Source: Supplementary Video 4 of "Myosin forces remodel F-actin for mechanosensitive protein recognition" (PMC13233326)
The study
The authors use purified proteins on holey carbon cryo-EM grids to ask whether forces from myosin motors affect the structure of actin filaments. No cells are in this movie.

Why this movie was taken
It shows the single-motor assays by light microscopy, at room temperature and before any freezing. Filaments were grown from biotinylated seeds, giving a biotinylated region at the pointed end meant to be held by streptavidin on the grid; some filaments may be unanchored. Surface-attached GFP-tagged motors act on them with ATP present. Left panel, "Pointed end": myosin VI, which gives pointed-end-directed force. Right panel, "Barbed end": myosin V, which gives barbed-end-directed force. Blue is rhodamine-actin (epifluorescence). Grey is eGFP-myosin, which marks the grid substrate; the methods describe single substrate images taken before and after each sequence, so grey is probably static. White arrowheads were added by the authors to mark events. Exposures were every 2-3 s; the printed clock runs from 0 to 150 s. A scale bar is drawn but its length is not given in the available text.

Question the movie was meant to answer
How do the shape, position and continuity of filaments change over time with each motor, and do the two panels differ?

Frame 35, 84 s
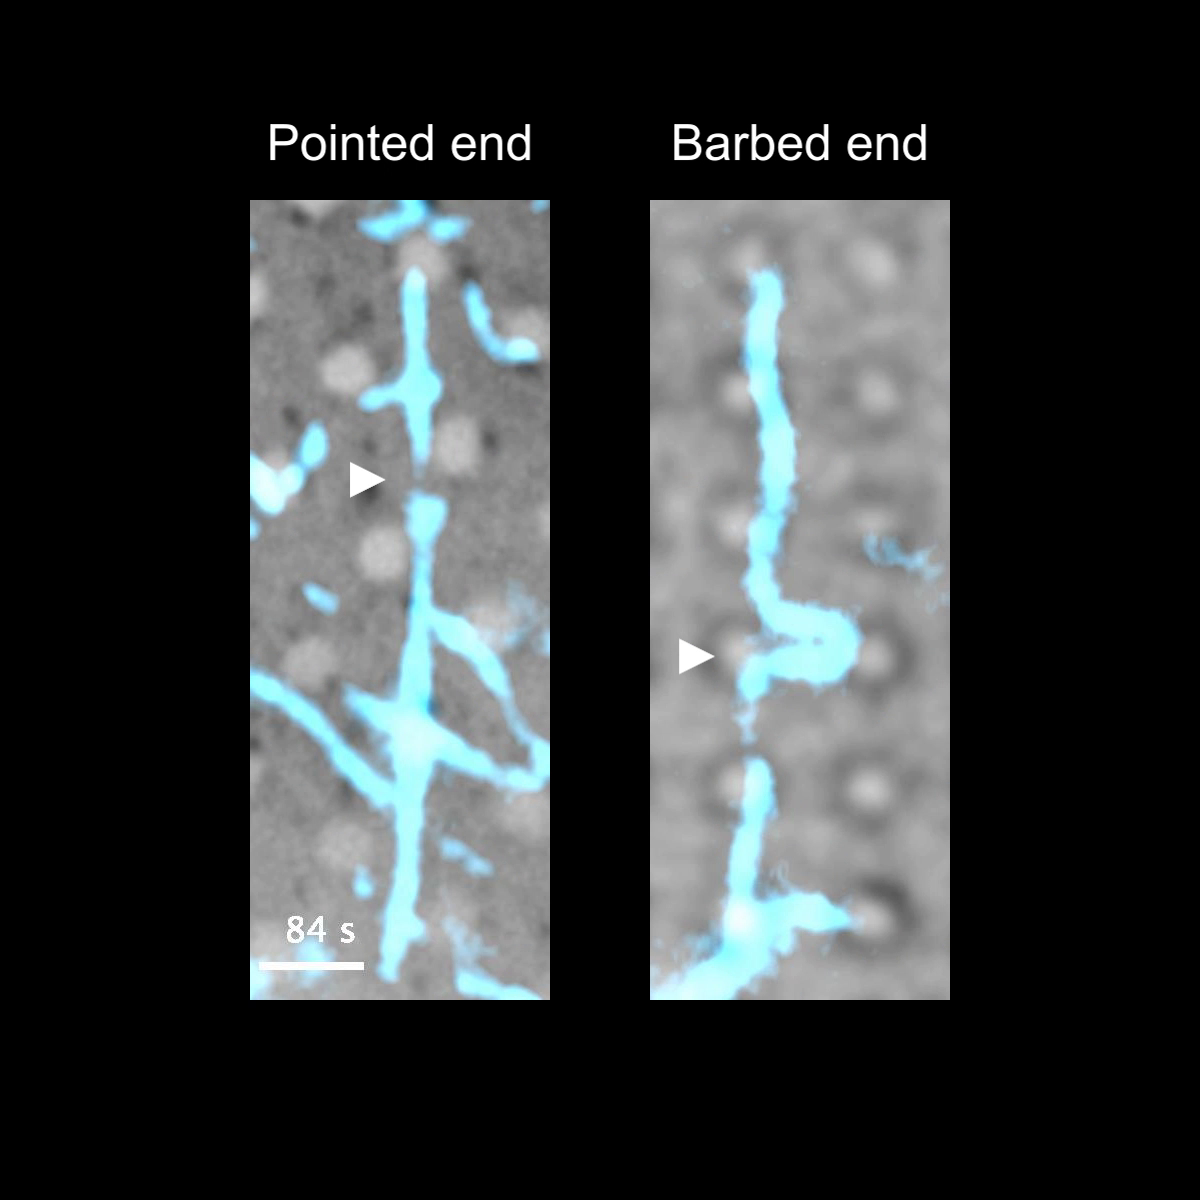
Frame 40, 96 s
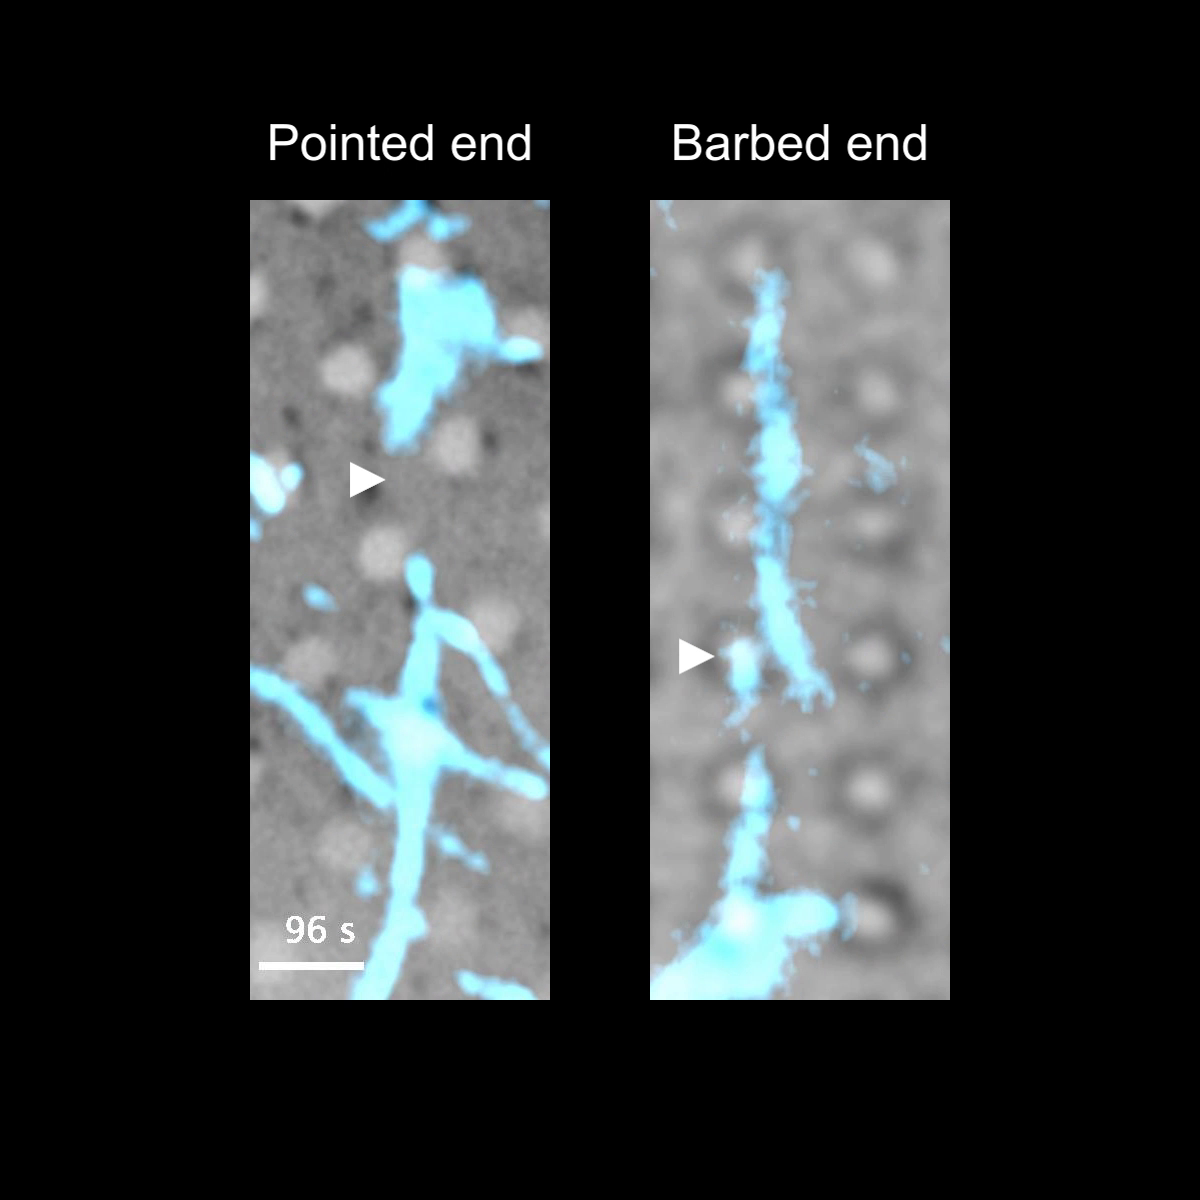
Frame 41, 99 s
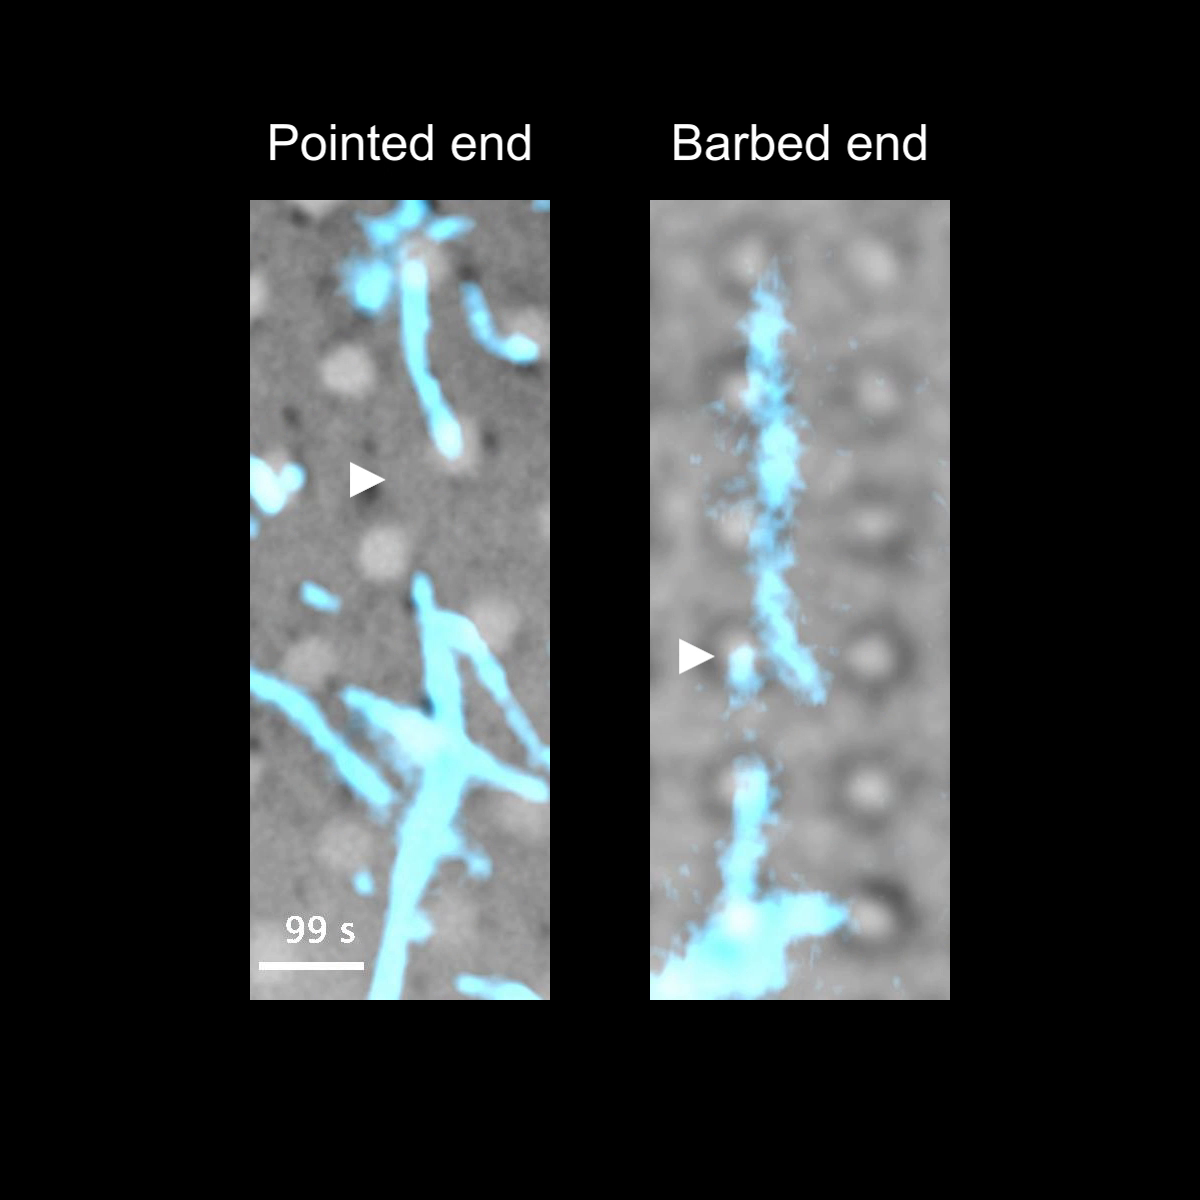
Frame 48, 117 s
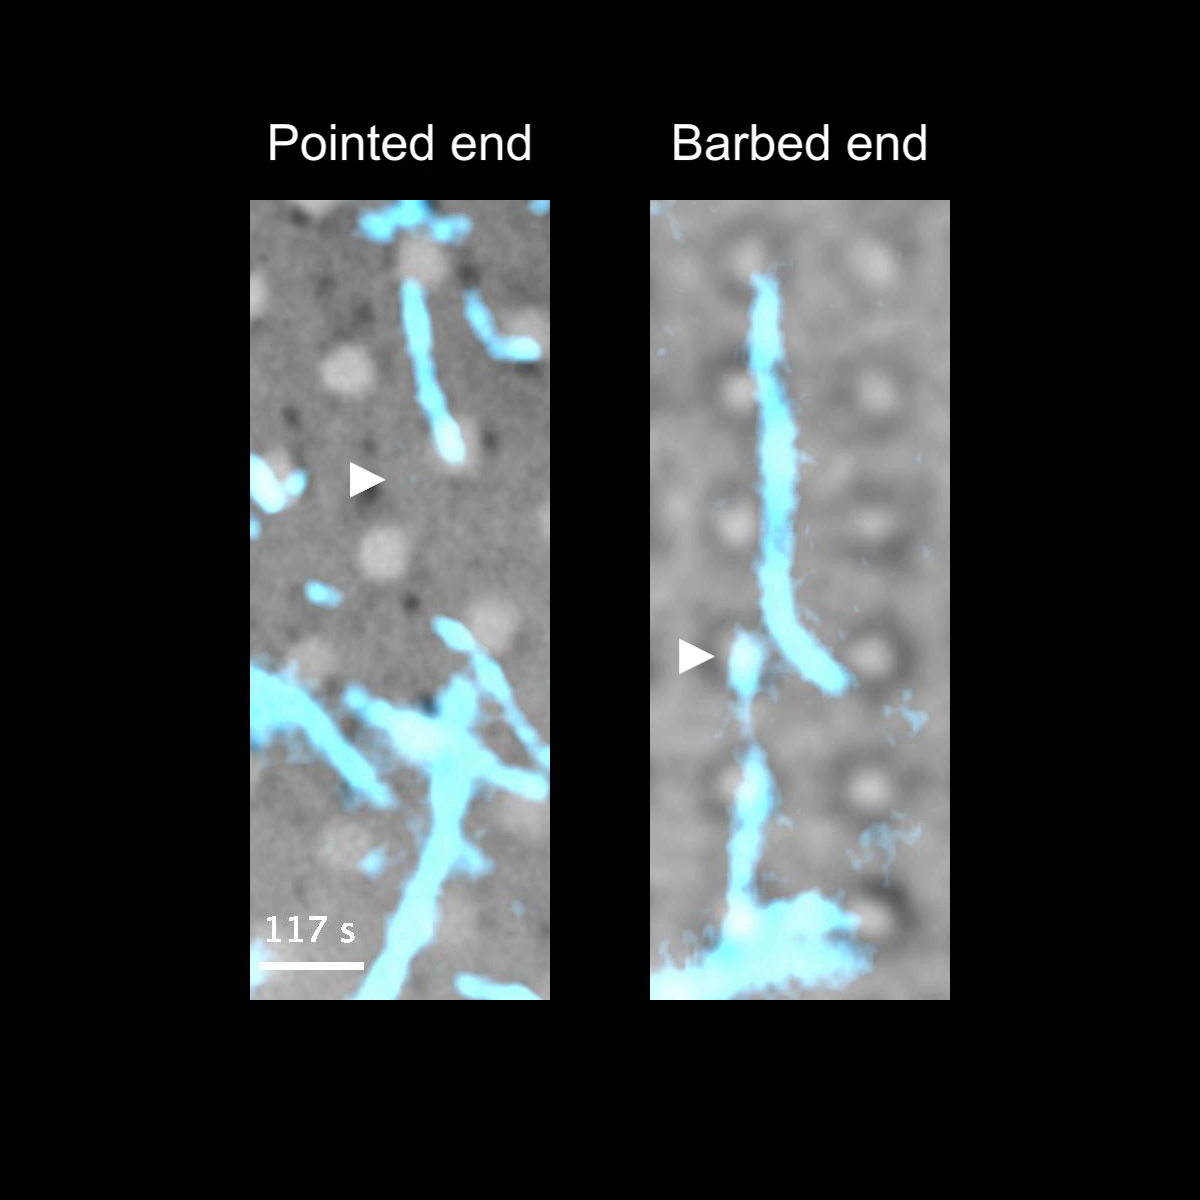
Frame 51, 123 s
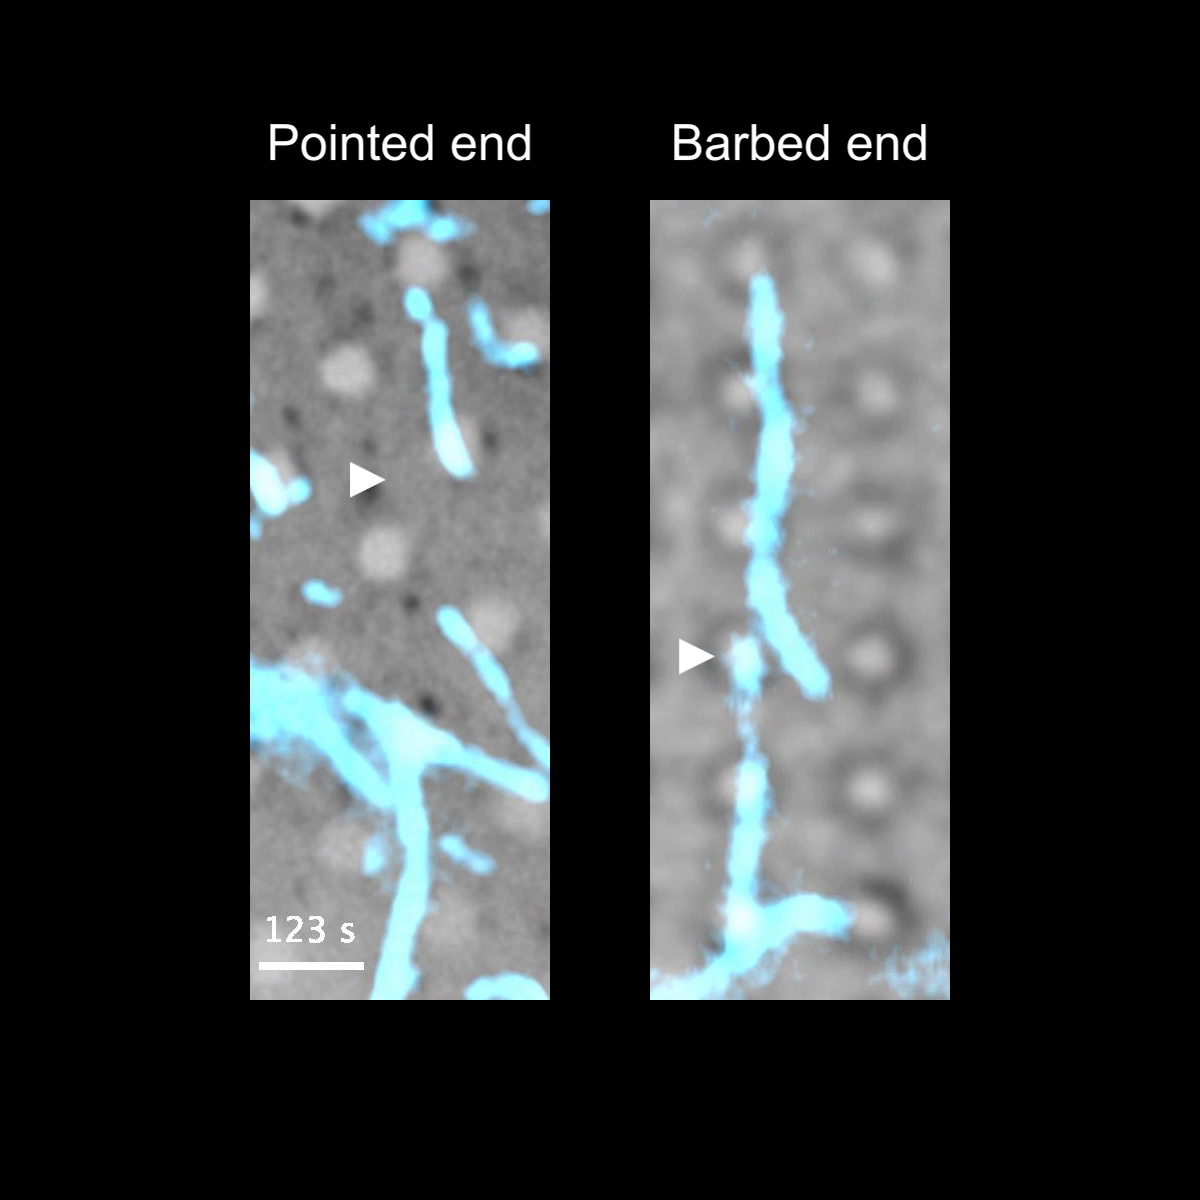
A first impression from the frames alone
After parting, the myosin VI piece glides at once, but neither myosin V piece travels or re-buckles. Seen: the myosin VI lower piece retreats steadily from 84 s. After the hairpin is lost by 96 s, the myosin V upper strand keeps its far end fixed and stays nearly straight for over 50 s, and the stub stays in place. Established: active barbed-end-directed motors should push an anchored piece into a new buckle or carry an unanchored piece away pointed end first. Inference: the motors near the hairpin may have been few or inactive by then, the strand may be stuck at several points, or motors on the lost segment did most of the pushing. This asymmetry is not explained by tension versus compression alone.

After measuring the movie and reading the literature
A broken actin strand that was already still
In one break per motor, one of two myosin VI pieces slid away at about 0.1 micrometre per second while neither of two myosin V pieces moved along, but the upper myosin V strand had already been still for about 48 seconds before it broke, so one pinned filament explains it better than a difference between the motors.

When an actin filament loaded by surface-bound motors breaks, its pieces should show what the motors were doing. The reader saw a myosin VI piece glide off while neither myosin V piece moved. The movie holds one break per motor, and motors, anchors and polarity were not imaged on each piece, so any cause remains untested.

The observation holds, more narrowly. With myosin VI, 1 of 2 daughters glides at once: the lower one, at 5.5 px/s from 84 to 105 s, about 0.1 um/s on an assumed hole pitch. The upper one stays for over 30 s and then creeps. With myosin V, 0 of 2 daughters travel. The upper strand keeps its top end, and its tail stays 156.6 +/- 4.2 px long from 96 to 150 s, swinging only sideways. The stub is still, though it is faint in some frames.

This stillness did not begin with the break. Up to 42 s the upper strand lies 14.1 px (RMS) from its later course. It snaps straight between 42 and 45 s, and then stays within 1.9 px before the break and 3.3 px at 108-150 s. That is about 48 s of stillness before parting, for the upper strand only. The hairpin can be called quiet just for the last 15 s before parting, because fuzzy actin hides its edge from 45 to 75 s. Frames 40-43 are dim or blurred, so the break itself is poorly seen.

The best explanation is local: this filament was held at several points, and its short tail met too few active motors to buckle again. The assay geometry helps, since an anchored upper piece should not travel, but that also explains the still upper myosin VI piece. Myosin V is not generally weak: in Video 2 it moves linked, unanchored filaments at about 240 nm/s (34 tracks) against about 50 nm/s for myosin VI (77 tracks). That surface is not a matched control, and the slow counts there (2 of 34, 13 of 77) are too few to rank the motors. One dual-motor fragment also stays still with ATP.

The paper already states that myosin VI filaments glide after rupture and that myosin V gives buckling (preprint). What is left is that one myosin V filament's pieces then sat still, which its text, Figs. 1 and 2 and Extended Data Figs. 2 and 4 do not discuss. Sliding blocked by nonfunctional motors and pinned filaments that motors cannot bend are described elsewhere. I score it as ordinary.

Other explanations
1. Geometry alone (overlaps with pinning): anchored upper piece cannot travel, stub ends in a bright actin node. For: assay design in Fig. 1d, Extended Data Fig. 4f. Against: does not predict the lack of re-buckling. Polarity untested. 50% as a major part.

2. Few motors under the tail, so the force is below buckling. For: the tail swings like the simulated 'fluctuation' regime. Against: does not explain the still upper strand before the break. Motor count untested. 25% as part.

3. Motors spent by light or ATP loss. For: the V strand quiets with time. Against: the VI panel still moves at 150 s, but it is another preparation, so this is weak. 12%.

4. Display artefact. For: ten duplicates, frames 40-43 degraded. Against: later clear frames are also still, and the same measure sees motion before 45 s. 5% for the stasis; likely matters for how the break looks.

5. Motor-specific stall after compressive breakage. For: 1 of 1 myosin V break. Against: upper strand still 48 s before the break; only 1 of 2 VI pieces glides. 3%.

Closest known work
Nearest: PMC13233326 (source, opened): same movie, VI gliding after rupture and V buckling stated. Left as new: only that, in 1 filament, neither V piece travels or re-buckles for about 50 s. PMC11343212 (preprint, opened): nearly the same sentence. PMC6494787 (opened): nonfunctional heads obstruct sliding and blocking them raises the motile fraction; same possible cause, but muscle HMM and no breaks. PMC12056559 (opened): simulated pinned filaments only fluctuate when motors cannot reach the buckling force; simulation. PMC3545444 (opened): myosin filaments buckle and break membrane-bound actin and then drag fragments; myosin II. PMC7948409 (opened): motor-driven fragmentation in the motility assay; passages read do not follow single daughters. PMC9719553 (abstract only): pinned gliding microtubules bend and break.

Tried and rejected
Withdrawn from my first version: that the whole V strand (hairpin included) stopped 48 s before the break; the new trace supports this for the upper strand only. Also withdrawn: that Video 2 shows myosin V stalling less often than VI; the slow counts are small and change with the size cut-off. The hairpin trace is unreliable at 0-15 s and 45-75 s, where fuzzy actin merges.
Rejected: splicing or duplicates as the cause of stasis; lasting intensity change; whole-component bottom edge as a tip measure; kymograph bands as sliding marks, as they may be the blended substrate; one-step nearest-neighbour matching for myosin V, biased at longer lags. Literature searches for post-break behaviour with these motors found nothing nearer.

